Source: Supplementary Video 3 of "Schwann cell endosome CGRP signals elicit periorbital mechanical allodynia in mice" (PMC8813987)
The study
The authors use cultured Schwann cells and mice to ask where and how the neuropeptide CGRP acts in the periphery in pain, including whether its receptor (CLR/RAMP1) signals from the cell surface or from inside the cell.

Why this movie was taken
It is one of a set of live confocal movies following fluorescent CGRP in primary human Schwann cells under different treatments. Here the cells were preincubated for 30 min with PitStop2 (30 µM), used as an inhibitor of clathrin-mediated endocytosis. Left panel: TAMRA-CGRP alone (red). Right panel: TAMRA-CGRP (red) merged with Rab5a-GFP, an early endosome marker (shown in cyan, labelled Endosomes). The printed clock runs from -02:00 to 30:00 min; a 2 min baseline was recorded before TAMRA-CGRP was added (1 µM on the frame label). Images were captured every 15 s. Scale bar 20 µm.

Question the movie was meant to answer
In a PitStop2-treated cell, where is the TAMRA-CGRP signal over 30 min, and does it coincide with the Rab5a-labelled endosomes?

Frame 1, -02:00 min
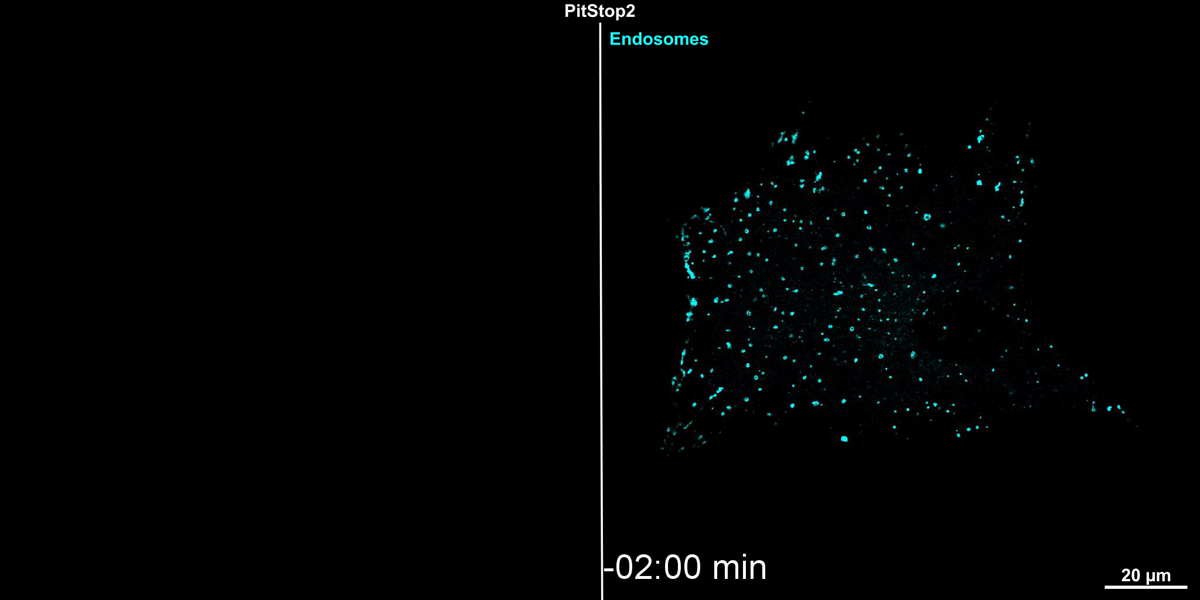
This flattened human Schwann cell carries the machinery for a peptide's journey inward. CGRP binds CLR/RAMP1, a Gs-coupled receptor that raises cAMP. In other cells, the activated receptor recruits β-arrestin, gathers in clathrin-coated pits and is pinched off by dynamin into vesicles that fuse with Rab5a-positive early endosomes, where it can continue signalling. TAMRA-CGRP reports where the ligand goes, and Rab5a-GFP marks that first sorting station. PitStop2, meant to stop clathrin's terminal domain from binding its adaptors, tests whether this route is needed. If it is, the ligand should stay at the surface or be scarce inside; if peptide still reaches Rab5a endosomes, the block is incomplete or another entry route operates.

The cell is now at baseline, before ligand, and the TAMRA channel is essentially empty, so autofluorescence contributes little. Hundreds of discrete early endosomes are spread through the cytoplasm and into the tapering processes, with brighter clusters near some margins, and they spare an oval area that is probably the nucleus. The larger ones appear as rings, as expected for Rab5a on the membrane around a lumen, perhaps enlarged by Rab5a overexpression. Thirty minutes of PitStop2 has therefore not eliminated the early endosome compartment, although this does not show whether uptake into it is blocked.

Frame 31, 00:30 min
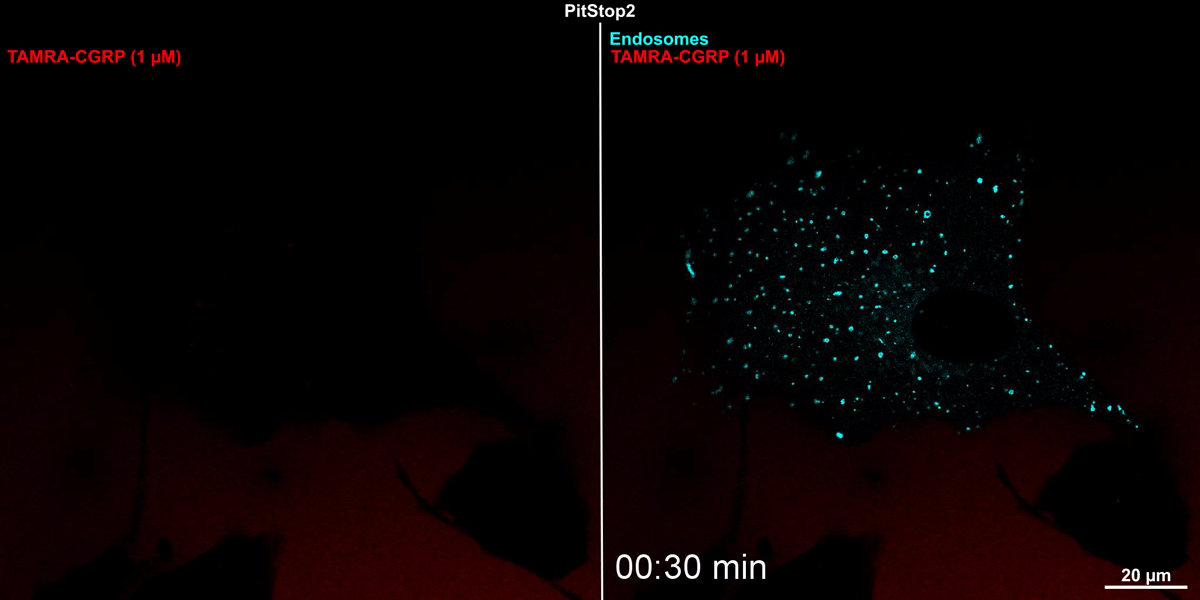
TAMRA-CGRP has reached the Schwann cells but is still outside them. Through 00:15 its channel holds only a few faint specks within the cell; some are there before addition, so they are probably autofluorescence rather than ligand. By 00:30 the peptide fills the medium on one side of the cell and fades across the field, so it is probably still mixing and this cell's exposure is uneven. The cell body and several neighbours without visible Rab5a-GFP exclude it and stand out as dark silhouettes, as expected for a peptide that cannot cross intact membrane unaided. No bright rim marks ligand concentrated on receptors, and no Rab5a endosome has visibly gained peptide. Thirty seconds is too early to credit PitStop2 with that.

The early endosomes mostly hold their positions, including the large ring near the nucleus; without an untreated cell beside it, this frame cannot tie that to the drug. Marginal clusters dim while the oval void sharpens, supporting its identity as the nucleus. A slight upward focus drift probably explains both, rather than endosome loss.

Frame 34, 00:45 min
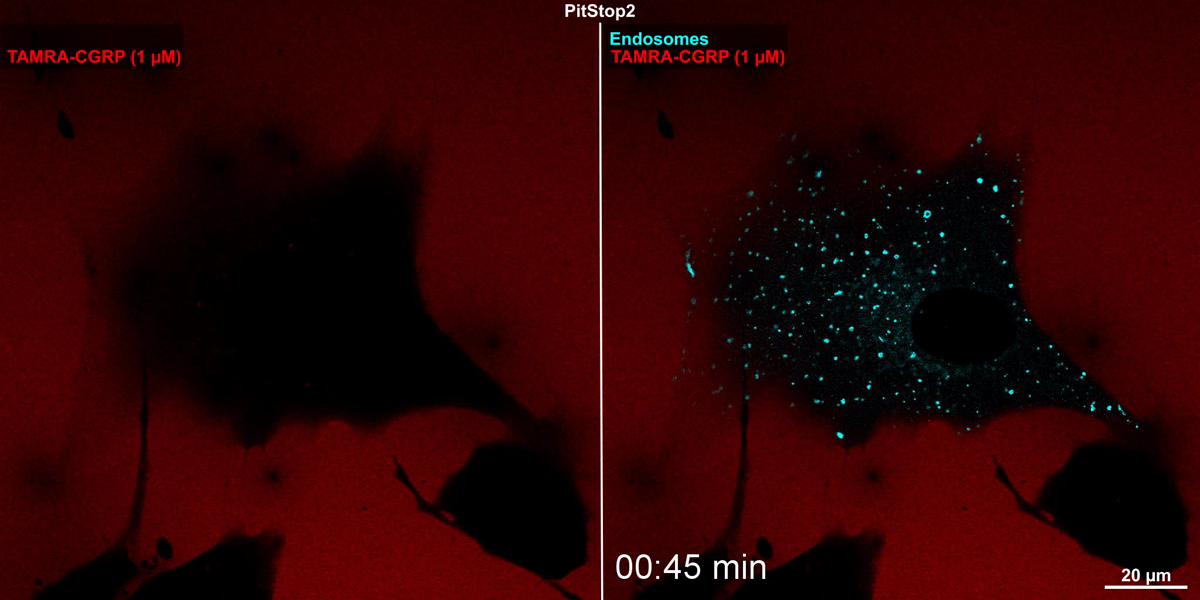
TAMRA-CGRP now surrounds the whole Schwann cell, although its exposure is still uneven. Within one 15 s step the peptide spreads from one side to all sides, as mixing would do, but the medium beyond the upper spiky processes is still only a little over half as bright as on the side where peptide first arrived. CGRP typically binds CLR/RAMP1 at nanomolar concentrations, so even half of 1 µM should occupy most surface receptors quickly. No bright rim shows this binding, but the bright free peptide could hide a thin layer of bound ligand.

The cell still excludes the peptide, so its plasma membrane remains an intact barrier after PitStop2. Its edge is sharp beside the nucleus and along the tapering process but hazy on the opposite side, where Rab5a endosomes continue into the haze. There the thin lamella probably shares the optical section with medium, so overlap is not evidence of uptake. The endosomes barely move and none clearly gains peptide; faint specks inside the cell include ones visible before ligand arrived, so they do not report uptake. This is still too early to judge the block.

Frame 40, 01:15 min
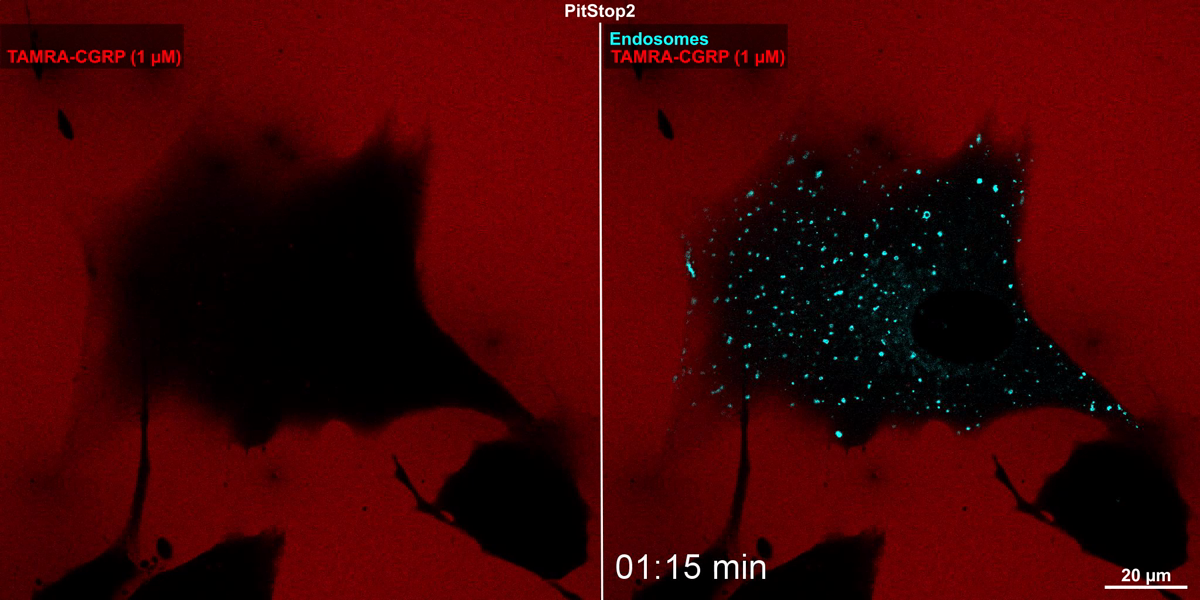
The Schwann cell is still held at the first step, with ligand outside and none detectably inside, while its exposure to TAMRA-CGRP goes on rising. The medium brightens on all sides, most where it had lagged beyond the cell's upper spiky processes. The bath is now close to even, so near-full exposure dates from about 01:15.

The cell interior stays dark against this brighter bath, so neither leakage nor bulk fluid uptake is yet evident. The faint specks seen earlier have not grown or multiplied, and the lumen of the large ring endosome remains free of visible peptide. Most Rab5a endosomes keep their places. Those in the thin lamella look slightly clearer as the perinuclear haze fades, probably because focus has dropped a little toward the substrate rather than because new endosomes have formed.

The absence of uptake fits a PitStop2 block, but about a minute of exposure is also short for untreated cells to accumulate visible ligand.

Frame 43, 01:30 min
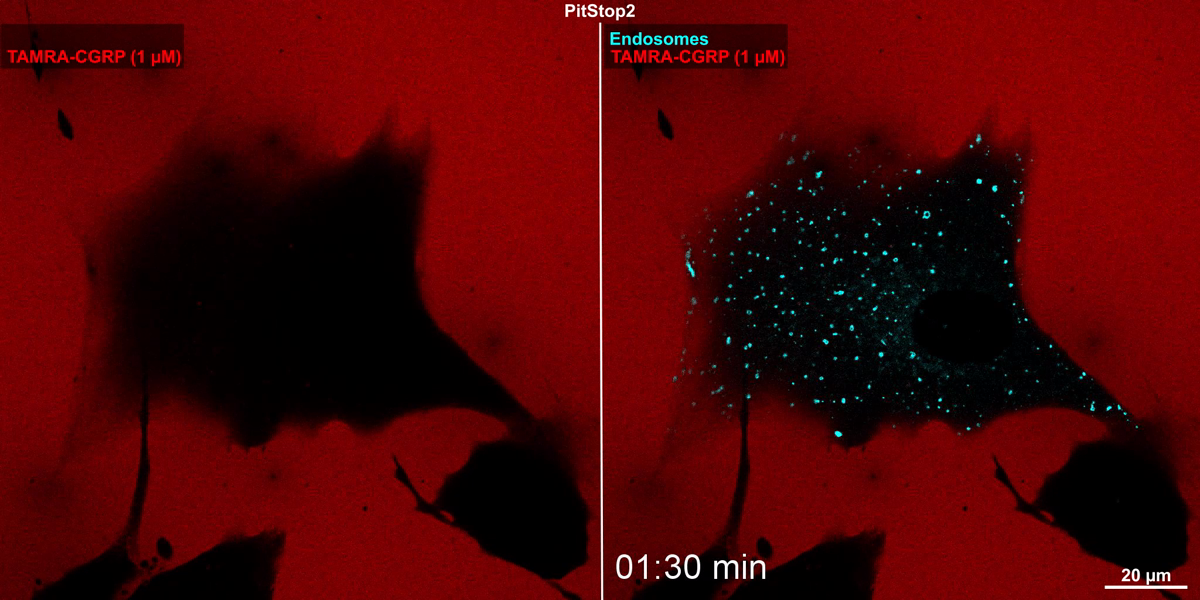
The Schwann cell still keeps TAMRA-CGRP outside while its exposure edges up. The medium brightens modestly on all sides, so the concentration had not quite plateaued at 01:15. Because the rise is in the bath, the slightly brighter haze over the thin upper lamella most likely reflects medium sharing the optical section, not peptide entering the cell.

The thick cell body stays dark, with no bright rim and no peptide gained by the Rab5a endosomes, including the lumen of the large ring. Most endosomes shift little in 15 s, and their number and size look unchanged. In other cells, early endosomes alternate pauses with short microtubule-driven runs, so this stillness over one step is not evidence of a PitStop2 effect. The lack of visible uptake remains compatible with a block, but also with the normal delay before enough ligand collects to be seen.

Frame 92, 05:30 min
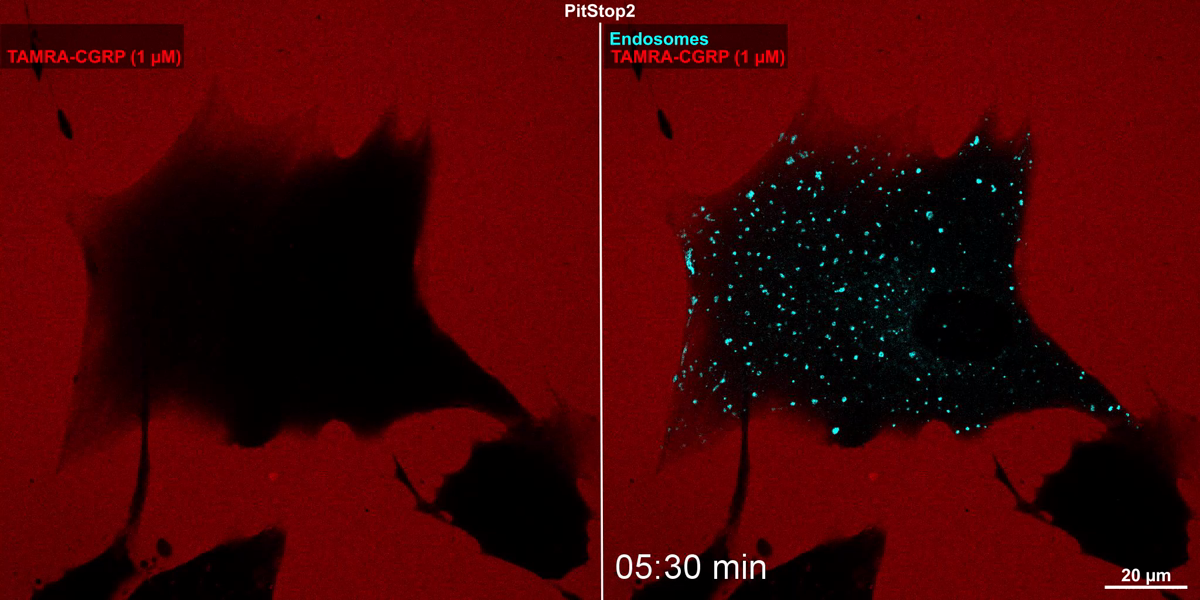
The Schwann cell still has no detectable TAMRA-CGRP inside after about four minutes of full exposure. Its thick body stays dark, and no Rab5a endosome, including the large ring near the nucleus, gains peptide. In the vehicle-treated companion cell, peptide puncta are just beginning to appear at this time, mostly on Rab5a endosomes, so the absence fits a PitStop2 block better than it did at 01:30 but is not yet decisive.

The bath brightens until about 02:15, then dims gradually. The cell is too small to drain it, so bleaching, adsorption or the lower focal plane are likelier causes.

Between about 01:45 and 02:45 one endosome between the large ring and the perinuclear zone draws out a thin Rab5a streak, up to about 4-5 µm long, then shortens again. It is probably a brief tubule, showing that the early endosome membrane can still remodel.

The cell's thin lamella and pointed margins emerge clearly, marginal endosomes sharpen, and blurred dark patches in the bath fade away. All fit focus settling toward the substrate, so the cell has probably not spread. The early endosome population persists, so the missing peptide is not explained by its loss.

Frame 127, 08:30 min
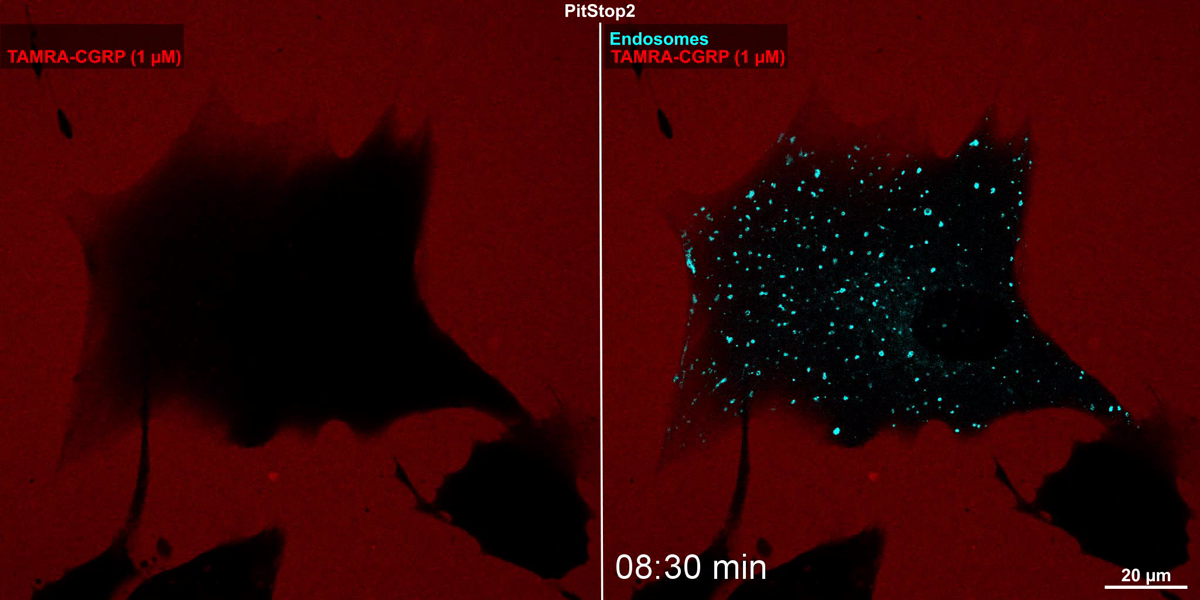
The Schwann cell still shows no detectable TAMRA-CGRP in its Rab5a endosomes after about seven minutes of full exposure, and its thick body stays dark. In the vehicle-treated companion cell, about twenty peptide puncta are visible by now, most of them on Rab5a endosomes, so the normal delay no longer explains the empty endosomes here and the case for a PitStop2 block strengthens. Low surface CLR/RAMP1 in this one cell would still look the same, because no bound ligand is visible.

The medium dims steadily while the nuclear outline and endosomes stay sharp, so further focus drift now seems less likely than bleaching or adsorption. One persistent spot in the open medium beside the cell, probably aggregated or adsorbed peptide, stands out slightly more, so concentrated TAMRA remains detectable.

The early endosomes keep a recognisable arrangement, with a typical net displacement of about 0.3 µm in three minutes, roughly a third of that in the vehicle cell. The difference is already present before ligand, so it is not a response to CGRP; whether it reflects PitStop2, tethering or simply a different cell is a guess.

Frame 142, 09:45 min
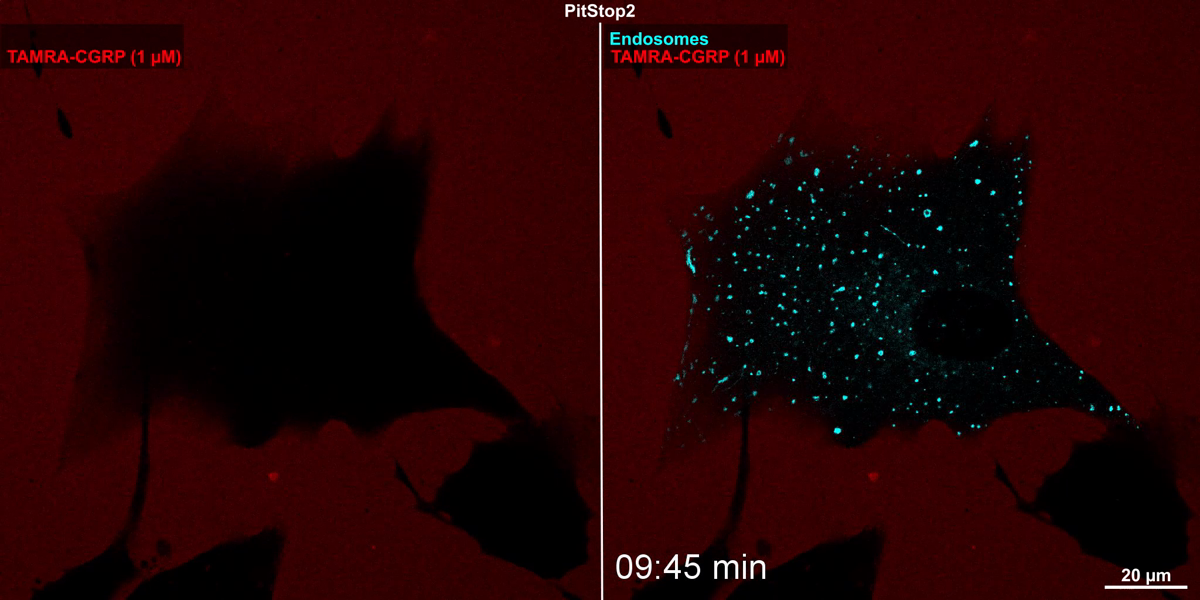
One Rab5a-positive early endosome membrane in this Schwann cell is probably being drawn out into a tubule, showing that the compartment is still dynamic under PitStop2. Between the large ring and the perinuclear zone, almost exactly where a shorter streak came and went near 02:15, a short streak at 08:30 lengthens over about a minute into a thin, beaded thread roughly 8-10 µm long, angled toward the nuclear side, and it persists at 09:45. Its persistence argues against blur from one fast vesicle. In other cells, microtubule motors pull such tubules from endosomes for sorting and recycling; a row of small vesicles on one track could look similar. The small displacements at 08:30 were therefore not a general arrest of endosome membrane.

The thread carries no visible TAMRA-CGRP, and neither do the other endosomes, so about eight minutes of exposure still yields no detectable uptake. The medium now dims much faster, losing more than a third of its signal since 08:30 while the nuclear outline stays clear, so a focus shift is unlikely. Dilution or medium exchange may be starting. Spots outside the cell stand out more, as expected for adsorbed or aggregated peptide. These are not endosomes.

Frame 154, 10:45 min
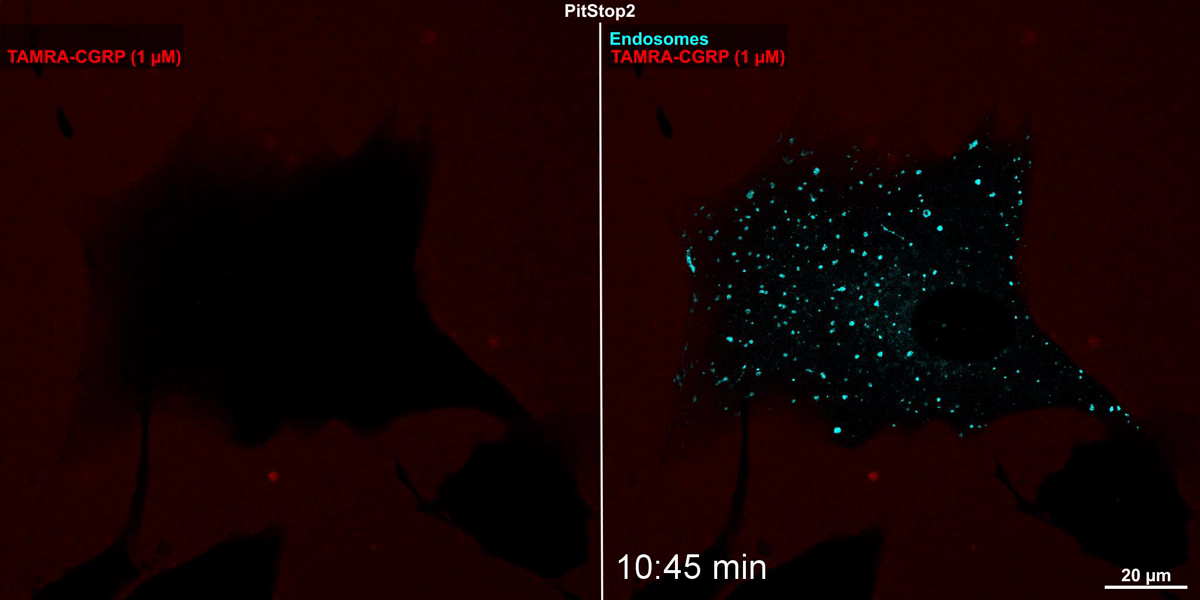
The Schwann cell is losing its supply of free TAMRA-CGRP, and still shows no clear uptake after about nine minutes. The bath falls by nearly half in this minute, continuing the steep drop that began after 08:30, while most Rab5a endosomes and the nuclear outline stay sharp. Steady bleaching or adsorption should slow rather than accelerate, and the vehicle- and Dyngo4a-treated companion cells also lose most of their bath between about 09:00 and 14:00. A shared step such as washout is therefore the likeliest cause, though the movie does not say so.

As the bath falls, ligand held on CLR/RAMP1 or in endosomes should become easier to see. In the vehicle cell about forty peptide puncta are now visible, most on Rab5a endosomes. Here no continuous rim emerges and the cell body stays dark. The faint patches showing near the upper margin sit where blurred dark shadows lay in the bath at 00:45-01:30, so they are probably fixed debris or blebs coated with peptide, not fresh uptake. The spot in the medium beside the cell persists, as expected for adsorbed peptide.

The Rab5a tubule is still present, slightly shorter and more beaded, perhaps retracting or beginning to divide.

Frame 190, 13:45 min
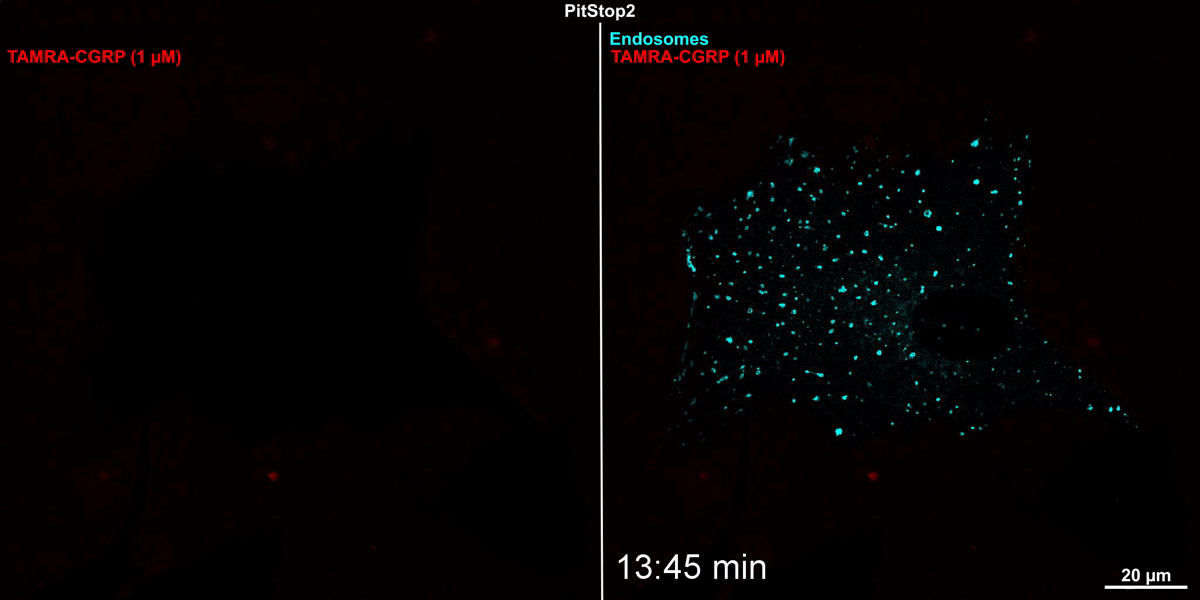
The Schwann cell has now lost nearly all of its free TAMRA-CGRP, yet it shows no ligand clearly held on its surface or inside. The bath goes on losing about half its signal each minute and levels off near 13:45 at about 3% of its peak, when the cell's silhouette almost disappears. Adsorbed spots beyond the cell persist, so TAMRA is still detectable and bleaching alone is unlikely. The nuclear void stays as clear as before, so a change of focus does not explain the loss; washout or dilution fits better.

Without the bath's glare, neither a receptor-bound rim nor peptide-filled endosomes emerge, including in the large ring. The vehicle-treated companion cell, with its bath similarly gone, shows about sixty puncta, most on Rab5a endosomes. This argues against appreciable uptake hidden until now and supports the PitStop2 block, although low receptor density in this cell is still possible. The faint patches at the upper margin stay put without a clear Rab5a partner and resemble the adsorbed spots.

The Rab5a tubule breaks up by about 12:15-12:30, probably through division or retraction, leaving a few short curved pieces at its site, while the surrounding endosomes mostly hold their places.

